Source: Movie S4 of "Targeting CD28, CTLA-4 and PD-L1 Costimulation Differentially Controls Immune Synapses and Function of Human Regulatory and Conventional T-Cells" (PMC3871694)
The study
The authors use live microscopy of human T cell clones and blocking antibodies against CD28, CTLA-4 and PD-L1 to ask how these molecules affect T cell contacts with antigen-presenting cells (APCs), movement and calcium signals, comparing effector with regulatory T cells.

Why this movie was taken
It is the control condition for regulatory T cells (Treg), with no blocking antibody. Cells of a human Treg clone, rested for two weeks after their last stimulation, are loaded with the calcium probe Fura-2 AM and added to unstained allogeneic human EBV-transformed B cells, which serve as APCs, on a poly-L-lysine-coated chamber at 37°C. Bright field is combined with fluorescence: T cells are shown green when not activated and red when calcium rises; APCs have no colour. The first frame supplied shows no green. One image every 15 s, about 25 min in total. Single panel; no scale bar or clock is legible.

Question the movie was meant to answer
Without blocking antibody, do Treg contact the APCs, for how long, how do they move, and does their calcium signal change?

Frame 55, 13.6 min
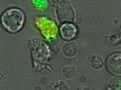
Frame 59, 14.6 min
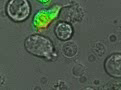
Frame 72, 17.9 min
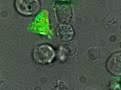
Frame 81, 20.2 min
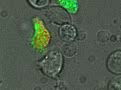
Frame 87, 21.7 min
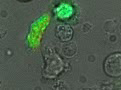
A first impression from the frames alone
Calcium stays raised for about nine minutes with repeated, unevenly spaced peaks, in a Treg that never arrests. Seen: activated-state Fura-2 signal starts up at about 12.6 min, peaks near 13.4, 15.7, 16.7, 19.2, 19.7 and 21.0 min, and does not return to its entry level between the main episodes. The cell keeps remodelling but moves little. Other Tregs in the field stay at baseline, so a global imaging change is unlikely. Established: repeated store release needs refilling, usually through Orai1. Inference: serial weak receptor signals, or an intrinsic oscillator, work without a stable synapse. The cell slowed before the rise began, so slowing may be permissive rather than a result of calcium. This is one cell, sampled every 15 s.

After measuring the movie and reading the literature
Regulatory T cell calcium flickers while held loosely
One human regulatory T cell, held for about nine minutes among unlabelled cells while it kept changing shape, showed raised calcium with three clear peaks and a few weaker ones, which is the kind of irregular calcium trace the authors already plot for this condition.

What cannot be tested comes first. There is no APC-free control, no channel block, no membrane label and no raw ratio, and S4 is the only control-Treg movie. Cause and mechanism stay open, and the episode is one cell.

The first reader saw a regulatory T cell that stays among unlabelled cells and turns from green to yellow-red several times. That is in the pixels. I measured red/(red+green) in its core, a stand-in for the Fura-2 ratio. The index is flat at 0.15 on entry, starts up at 12.6 min, and peaks at 13.4, 15.7, 16.7, 19.2, 19.7 and 21.0 min. Core changes exceed rim changes, brightness is steady and a neighbouring Treg stays low, so an artefact is unlikely, although a weak relation with cell area remains. Three of six peaks are strong; three are near twice the frame-to-frame noise. The late baseline is 0.21, so 'does not return' holds against entry more than exit.

Two statements need correcting. 'Never arrests' overstates it: over nine minutes the cell ends 0.12 diameter from its start, while a roaming cell in S2 covers about 2.3. It is held but remodelling, unlike the still effector cell of S1. And an earlier Treg here also turns red twice, the second time while moving freely. Other Tregs are not always quiet, and contact is not needed for every peak.

Repeated peaks occur in 2 of 5 other movies: the control effector cell (S1) and the CD28-blocked Treg (S5), one tracked cell each, both in conjugates. S2 and S3 are flat apart from an early blip in S3; S6 is too weakly coloured to weigh much. Onset follows arrival at the cluster, which favours a contact-driven signal. Against it, the index drops at 17.4-18.2 min without departure, stays low later although the cell remains nearby, and the S1 cell has small peaks before settling. Speed and calcium are unrelated in the episode (rho = -0.001). I infer ordinary T cell oscillation during a kinapse-like contact; spontaneous signalling is the main rival.

The paper covers the main point. Fig 4C plots a control Treg with irregular repeated peaks, and Fig 4D and the text give 0.39 peaks per minute, weaker than in effector cells. Elsewhere, crawling T cells signal in kinapses (PMC3784497), iTregs show multi-peak calcium (PMC5747524), and human T cells show spontaneous Orai1 signals with no partner (PMC5747518). What is left is one unusually long episode in one loosely held Treg: real, but a single example of a plotted behaviour.

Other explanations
1. Contact-independent spontaneous Orai1 signals (about 22%, or contributing). For: PMC5747518 shows them in human CD4 T cells with no other cell present; the early S4 Treg is red off contact; the main cell goes quiet and loud in the same place. Against: the 9 min clustered location and rise soon after arrival. S2 shows none in a moving cell, but that is a CD28-blocked Teff, so a poor control. Needed test, a no-APC control, cannot be run.

2. Imaging artefact from sequential exposures, focus or display scaling (about 8%). For: red/green rims and speckle, unprocessed frame 8, weak area relation (rho = -0.34). Against: core changes more than rim, steady brightness, low neighbour, no relation to speed. Raw ratio unavailable.

3. Serial weak signals from different B cells, one per peak (about 5% as the specific account). For: the leading process points at the upper B cell at several times. Against: partners do not visibly change in step with peaks in the frames viewed, judged by eye, not scored.

4. 'Slowing is permissive for calcium': untestable. Steps fall from 7-8 to 1.5-4.5 px over frames 46-51 and calcium rises from frame 51; one onset cannot order cause.

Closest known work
Nearest: PMC3871694 (source, most opened): repeated peaks in control Tregs plotted (Fig 4C) and counted (Fig 4D). Left as new: one longer episode in one held, remodelling cell.

PMC3509022 (opened in full, same group's abstract): 0.486 peaks/min in control Tregs, short contacts; summary only.

PMC3784497 (opened in part): T cells crawling on peptide-presenting COS-7 cells signal in what the authors call kinapses rather than stable synapses, 3.7 µm/min when activated, with oscillating cells; mouse hybridoma and naive cells, not human Tregs.

PMC5747518 (opened in part): intermittent Orai1-dependent calcium in human CD4 T cells with pauses and no other cells; cells slow when calcium is up, whereas no frame-by-frame relation is seen in this one, already held cell.

PMC5747524 (opened in part): iTregs on anti-CD3/CD28 show heterogeneous multi-peak calcium; mouse, plate-bound.

PMC5775504 (opened in part): durable T cell interactions without a stable synapse; Treg oscillations not reported in the passages read.

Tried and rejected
- Duplicate or spliced frames: none in S4 apart from dark frame 8; the other movies hold each frame about 3-5 times and were de-duplicated.
- Edge-fringe artefact: rejected for the cell body, core versus rim; a weak area relation remains.
- Speed against index: none.
- The first mask merged neighbours in frames 49-54 and 88-90, giving false speed spikes; replaced by a watershed split, which clips the cell at 86-87.
- Fig 4C control trace as this same cell: peak spacing loosely similar by eye, but it falls to baseline and covers 20 min while this cell is visible for 14; not claimed.
- Assigning peaks to individual B cells: not possible in bright field.
- The earlier wording that calcium falls because the cell leaves: dropped, since the cell stays nearby afterwards.

